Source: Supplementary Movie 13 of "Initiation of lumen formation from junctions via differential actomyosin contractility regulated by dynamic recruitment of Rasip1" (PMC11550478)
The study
The authors film endothelial cells of the dorsal longitudinal anastomotic vessel (DLAV) in living, anaesthetised zebrafish embryos. They ask how junctional proteins and apical membrane become, and stay, separate compartments, and what the protein Rasip1 and actomyosin contractility do in this.

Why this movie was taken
It is the wild-type recording in a set comparing non-muscle myosin II in wild-type and rasip1 mutant embryos. Green is Cdh5-Venus (VE-cadherin, an adherens junction protein, marking endothelial cell-cell junctions); red is Myl9a-GFP (myosin light chain 9a, a reporter of non-muscle myosin II), shown in false colour. In this vessel, junctions can form a ring, with the apical compartment being the area enclosed by it. Confocal imaging, 40x water objective, from 32 hours post-fertilization. Single panel, with a printed clock from 0 to 720 sec; about 46 distinct images, so roughly 16 s apart (inferred). No scale bar is visible in the frames supplied.

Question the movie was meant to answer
In wild-type embryos, where is the myosin signal over time, at the junctions or in the apical compartment, and how does it relate to Cdh5 and junction shape?

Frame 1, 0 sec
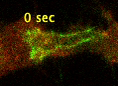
Two endothelial cells of the DLAV probably overlap here, joined by a ring of VE-cadherin junctions. In this vessel, sprouts from neighbouring segments meet and adhere first at a small contact, which then expands into a ring. The membranes enclosed by the ring become apical and can later separate as a lumen, so junctional proteins must be cleared from the interior and held at the rim. Non-muscle myosin II could help by pulling on actin, either along the junction or across the apical cortex, and Rasip1 is under test as a regulator of that contractility. This wild-type recording asks which pool of myosin is present, and when.

At 0 sec the ring is elongated and its sorting looks incomplete. Cdh5 forms two fairly crisp, nearly parallel junctions that approach each other at the narrow end, but at the broad end it is patchy, with a dense cluster at one corner and diffuse signal between the borders. Myl9a is spread through the flanking cell bodies and also lies within the broad end, mixed with Cdh5; a bright spot marks the narrow tip, and only faint lines accompany the junctional arms. Venus and GFP overlap spectrally, so part of the mixing and of those lines could be crosstalk, and two overlapping cells also add their cytoplasmic signals. A single frame cannot show whether the apical myosin is contracting.

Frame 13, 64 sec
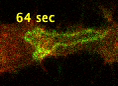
The ring is sorting further within about a minute: Cdh5 is gathering into a rim at its broad end, while Myl9a builds up at one corner of it. The diffuse Cdh5 at the upper corner progressively resolves into a curved, lobe-like junction. The lower-corner cluster stays dense but spreads inward, and the border between the two corners becomes indented. The lower junction also bends into the ring beside that cluster, whereas the narrow arms stay nearly parallel and their Cdh5 can now be followed further toward the neighbouring cell.

Myl9a in and just inside the lower corner rises from 48 sec and is about a third brighter at 64 sec than at the start, while the flanking cell body brightens only slightly. Cdh5 there rises too, but by too little for crosstalk alone to account for it easily. Local actomyosin recruitment would fit the inward bending, though membrane protrusion or a change in focal plane could look similar, and no directed flow is seen. Elsewhere in the broad end Myl9a patches shift between images, and a faint Myl9a line accompanies the lower arm. A thin Myl9a-positive process, probably a filopodium or retraction fibre, becomes visible below the lower corner, showing that the cell edge there is active.

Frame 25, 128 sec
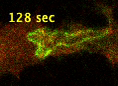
The ring keeps remodelling at its broad end, where Cdh5 is moving from a patch towards a line. The dense lower-corner cluster narrows and opens into a V: by 128 sec two Cdh5-rich limbs flank a dimmer, Myl9a-containing cleft. This probably reflects clearance of Cdh5 from between two junction segments, or its condensation into them, which would extend the enclosed apical area into the corner. The border between the corners becomes more sharply indented and the upper lobe more pointed, consistent with continued inward tension, though not proof of it.

The corner's Myl9a is most focal at 80–96 sec, on the inner limb of the forming V, and falls back towards its starting level by 128 sec as the corner narrows. In other work on this vessel, brief local Myl9a pulses along junctions accompany local constrictions (PMC11564304); this build-up resembles one, but a single case cannot show that it drove the change. Elsewhere in the broad end Myl9a remains mixed with residual Cdh5, without a sustained flow. Myl9a at the narrow tip, already present at 0 sec, is bright again from 80 sec; this could be local contractility or simply neighbouring cytoplasm. The arms keep their overall course but look more broken at 128 sec, with only faint accompanying Myl9a. The thin process below the lower corner is gone by 80 sec, so it was transient.

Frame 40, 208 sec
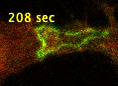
The broad end of the ring is shortening as its Cdh5 consolidates into a junction. The upper lobe retracts steadily toward the ring while the lower corner stays nearly in place, so drift alone cannot explain it. By 192 sec the zigzag border between the corners is a nearly continuous Cdh5 line, brightest at the shallow notch. Tension that removes slack and condenses Cdh5 would fit, although retraction of the cell's protruding edge could do the same.

Myl9a now also follows this border as a line, standing above both the enclosed area and the flanking cell. It is stronger relative to Cdh5 around the notch and lower corner than at the upper corner, whereas bleed-through should give a similar proportion everywhere, so some junctional myosin is probably real. Myl9a also persists in the enclosed area, with shifting patches near the inward-moving border. Both pools could pull here, but no clear pulse or directed flow precedes the retraction.

At 208 sec the inner limb of the lower V runs into the lower junction, so it was probably part of that border rather than one side of a lasting apical cleft. The lower arm develops a step from 192 sec, suggesting uneven tension, while Myl9a at the narrow tip fades by 208 sec.

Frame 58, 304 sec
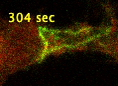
The ring's border is tightening into straighter, thinner junctions, and its lower corner is closing up. Between 224 and 256 sec the two limbs of the Cdh5 V merge into one line, leaving a Y-shaped vertex from which a single junction runs outward along the cell edge, lengthening by 304 sec. The closure supports the view that the cleft was not a lasting apical pocket. It may reflect zippering of junctions or the collapse of a small overlap.

The upper lobe narrows to a point, and from 272 to 304 sec the step in the lower arm smooths into a nearly straight, continuous line. Other work on this vessel links the straightening of zigzag junctions to local junctional Myl9a enrichment and constriction (PMC11564304). Tension is therefore plausible here, though stretching by the neighbouring cell could do the same.

Myl9a traces the broad-end border as a nearly continuous line, clearest at 224 and 304 sec, and carries about twice as much signal relative to Cdh5 in its lower half as near the upper corner, so crosstalk alone is an unlikely source. Myl9a also collects just inside the vertex from 240 to 272 sec, as the limbs merge, and a patch grows beside the upper arm. Along the straightening lower arm the Myl9a line is thinner and weaker. Residual Cdh5 near the upper corner shows that apical clearance is still incomplete.

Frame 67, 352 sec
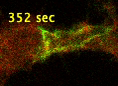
The ring is pulling in its upper corner, much as it did earlier at the lower one. Between 320 and 352 sec the pointed lobe closes until the two junctions meet further inward, leaving a short Cdh5 spur pointing outward. The broad-end border now runs more directly between two Y-shaped vertices. Zippering of the flanking junctions, or tension shortening the border, could explain this; either would trim a corner from the enclosed area.

Consolidation is not uniform. Cdh5 in the lower half of the border and the outward junction becomes broader and more diffuse from 336 sec, perhaps because the contact tilts or spreads. The upper arm also fragments near the new vertex, where a Cdh5 patch bends into the ring, while the lower arm stays fairly straight.

Myl9a stays strong along the border, especially its lower half, whereas the bright Cdh5 at the new upper vertex carries little. That contrast argues for a real junctional myosin pool in the lower border, since crosstalk should be strongest where Cdh5 is brightest. The myosin is therefore not concentrated at the corner that is closing. The Myl9a patch beside the upper arm peaks at 352 sec, well above its level at 304 sec, with little change in Cdh5, so local contractility is plausible there too. Weaker Myl9a remains across the enclosed area.

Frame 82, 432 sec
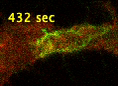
The ring's broad end now spreads outward, so its earlier tightening was not one-way. From 368 to 400 sec the lower half of the border loses its single crisp line as diffuse Cdh5 extends over the flanking cell. By 432 sec Cdh5 has gathered at the front of this area into a new line, running from the upper vertex to an outward corner, while the upper spur persists. This favours the earlier suggestion that the contact was spreading, though tilting could contribute.

In other work on this vessel, junction-based lamellipodia push VE-cadherin forward and form a second junction ahead of the old one, which F-actin remodelling then pulls forward to merge with it (PMC6119192). The sequence here resembles the first steps, but no pull-up is visible yet. At the old border Myl9a draws together into a patch that is brightest around 400 sec, while Cdh5 there becomes dimmer and more spread out. The opposite trends mean that crosstalk does not explain the patch, so myosin probably accumulates at the dispersing border; whether it contracts is not shown.

Cdh5 along the upper arm becomes more continuous near the vertex, while the lower arm loses its straightness. The Myl9a patch beside the upper arm fades from its 352 sec peak, and the line of Myl9a along the broad-end border is lost as that border disperses.

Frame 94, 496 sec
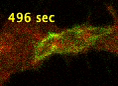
The broad end of the ring is reorganising around the new front junction, while the older border collapses inward instead of being pulled forward. By 448 sec the diffuse old border condenses into an oblique band rich in both Cdh5 and Myl9a. By 480–496 sec it has shrunk to a bright focus at the inner end of the lower junction. Meanwhile Cdh5 extends along the outward edge toward the lower corner, so the area between the old and new borders is probably joining the enclosed compartment, although some diffuse Cdh5 remains. The old border's inward shift weakens the comparison with junction-based lamellipodia, in which it should advance toward the new one.

The upper spur shortens steadily and is nearly absorbed into a dense Cdh5 vertex by 496 sec, consistent with retraction under tension. Myl9a lies on the collapsing band and then beside the inner focus on the enclosed side, with more signal relative to Cdh5 than the dense vertex has, so it is probably genuine myosin. A second patch builds near the narrow end from 448 sec and is brightest around 480 sec, with no matching rise in Cdh5. These are local accumulations that could contract the old border or the apical cortex, but no directed flow is evident. The lower arm becomes more diffuse, without a clear myosin line.

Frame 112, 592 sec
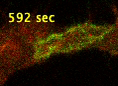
The ring stops spreading and settles, and its enclosed area begins to lose both markers. Its new front holds nearly the same position, forming a rounded cap by 512 sec and squaring off from 528 sec as Cdh5 reaches its upper corner. The front stays broad and mixed with Myl9a rather than sharpening into a single junction.

The dense Cdh5 vertex left by the retracted spur is compact until 528 sec, then draws out along the upper border and dims by 592 sec, probably as its cadherin redistributes along the junction. Cdh5 in the lower arm becomes easier to follow toward the narrow tip.

Myl9a beside the inner focus is strongest around 512–528 sec and then weakens; the patch near the narrow end weakens from 528 sec. Across the broad enclosed half, Myl9a falls by about a tenth between 528 and 592 sec and Cdh5 by slightly more, while both hold steady at the ring's rim. Because the rim and flanking cell do not dim, bleaching does not explain this; clearance of the apical compartment is probably advancing, though a focus change could contribute. The accumulations lasted tens of seconds or longer, but the focus barely moves as its Myl9a fades, so they are not shown to be contractile pulses. Residual Cdh5 behind the front means that clearance is still incomplete.

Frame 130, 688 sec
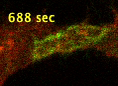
The ring's new front is now maturing into a junction, and the area behind it is losing both Cdh5 and Myl9a. From 624 to 656 sec the broad front becomes a steeper, more continuous Cdh5 band joining both corners. By 672 sec a dimmer pocket lies behind it, and the old inner focus has flattened into the lower junction by 688 sec. This supports the newly covered area joining the apical compartment, although faint Cdh5 remains there.

Myl9a in the broad enclosed half continues to fall and by 688 sec is about a quarter below its level at 528 sec, little above that of the flanking cell; Cdh5 there falls by a similar fraction while the rim stays bright. The exception at 672 sec is a narrow strip across the enclosed area, at the inner side of the pocket, where Cdh5 and Myl9a peak together. By 688 sec its Cdh5 has weakened and its Myl9a is mainly a patch near the lower junction. This could be a brief residual junction or a membrane fold, perhaps with actomyosin acting on it.

At the narrow end, Cdh5 at the end of the lower arm thickens and turns toward the upper arm, closing the ring with a blunter end. Myl9a is patchy inside it. The thin Myl9a-positive process on the upper edge, probably a filopodium, has stood there for minutes and persists.

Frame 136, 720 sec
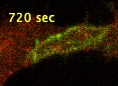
The ring ends the recording still remodelling: its upper front corner is tightening while a new skirt of contact spreads from the lower one. By 720 sec Cdh5 at the upper corner has drawn into a short spur slightly further inward, resembling the earlier lobe closure. Meanwhile diffuse Cdh5 extends beyond the lower front over the flanking cell, hinted at by 704 sec and clear by 720 sec, ahead of a still-bright junction. This recalls the spreading at 368–400 sec and could be another junction-based lamellipodium, but no new front line has formed and tilting remains possible. The pocket behind the front is less distinct at 720 sec, so its clearance is not secure.

Myl9a in the broad enclosed half stays at its low late level, with one weak patch beside the lower junction and shifting patches toward the narrow end. Over 12 minutes Myl9a has been recurrent rather than fixed: it gathered at the lower corner, lined the broad-end border, collected at the border as that collapsed, and then declined inside the broad end as Cdh5 cleared. The frames therefore show both junctional and enclosed myosin. In other work, wild-type Myl9a in this vessel lies mainly along junctions, with apical enrichment in rasip1 mutants (PMC11564304), so the late apical decline fits the wild-type state. Its force on the junctions remains inferred.

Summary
Two DLAV endothelial cells probably share this ring of VE-cadherin junctions, whose enclosed membranes are due to become apical. The system must hold Cdh5 at the rim and clear it from the interior. At 0 sec sorting is incomplete: Cdh5 is patchy at the broad end and linear along the arms. By 192–208 sec Cdh5 consolidates into a notched border. The lower corner closes to a vertex by about 256 sec, and the upper one leaves a spur by 352 sec. From 368 sec the contact spreads outward, and by 432 sec a new Cdh5 front appears. The old border collapses to an inner focus by 480–496 sec, and this flattens into the lower junction by 688 sec. The front stays diffuse at 592 sec, sharpens by 656 sec, and may be spreading again at 720 sec. Myl9a gathers in turn at the lower corner, along the broad-end border and at the collapsing border. From about 528 sec both Myl9a and Cdh5 fall by roughly a quarter in the broad enclosed half, while the rim stays bright. Tension is a plausible driver but was not measured, and clearance remains incomplete.

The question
Myl9a is seen in both places, and the balance changes. At the junctions, it concentrates at the lower corner at 48–112 sec and then forms a line along the broad-end border from about 192 to 352 sec, with fainter lines along the arms. In the lower border Myl9a is about twice as strong relative to Cdh5 as at the brightest Cdh5 corner, so Venus–GFP crosstalk probably does not account for all of it. In the enclosed area, Myl9a forms shifting patches, is highest at the broad end around 400–528 sec, and then declines to little above the flanking cells by 672–720 sec. Some Myl9a accumulations coincide with remodelling: the corner narrowing, the closing lower V at 240–272 sec and the old border's collapse. The upper corner closes with little Myl9a at its vertex, so the link is not consistent and does not prove pulling. Earlier work on this vessel found wild-type Myl9a mainly along junctions, pulsing with local constrictions, and apical enrichment in rasip1 mutants (PMC11564304). In the paired rasip1 mutant movie, both signals stay at least as strong inside as at the rim for 864 sec, without the late drop below the rim in Cdh5 seen here; that is one recording of each. Cytoplasm of two overlapping cells and noise also limit the apical reading, and one ring cannot show what is typical.

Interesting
1. The ring changes from a wedge to a spindle. Its narrow part becomes about 1.6 times as wide, mostly before 500 sec, while its broad end narrows by about a third and the outlined area changes by little more than a tenth. Apical area may be redistributed rather than simply expanded. Confidence is moderate, since tilt could contribute; volumetric imaging with an apical marker such as podocalyxin would test it.

2. Border replacement runs backward: a new front forms ahead (432 sec) while the old border, which keeps gathering Myl9a as its Cdh5 disperses, collapses inward instead of advancing to join it. This could incorporate newly covered membrane into the apical compartment. Confidence is moderate for the sequence and low for the incorporation. Photoconvertible VE-cadherin would show whether old cadherin feeds the new front, and an apical marker would test incorporation.

3. Corners close into vertices with outward spurs (256–352 sec), and the upper spur is then absorbed (496 sec). Myl9a collects beside the lower vertex as it closes but hardly at the upper one. This could be zippering or local tension trimming the ring. Confidence in the closure is fairly high, in the cause low. Laser cuts at a vertex or across the enclosed cortex, with and without acute myosin inhibition, would separate these.

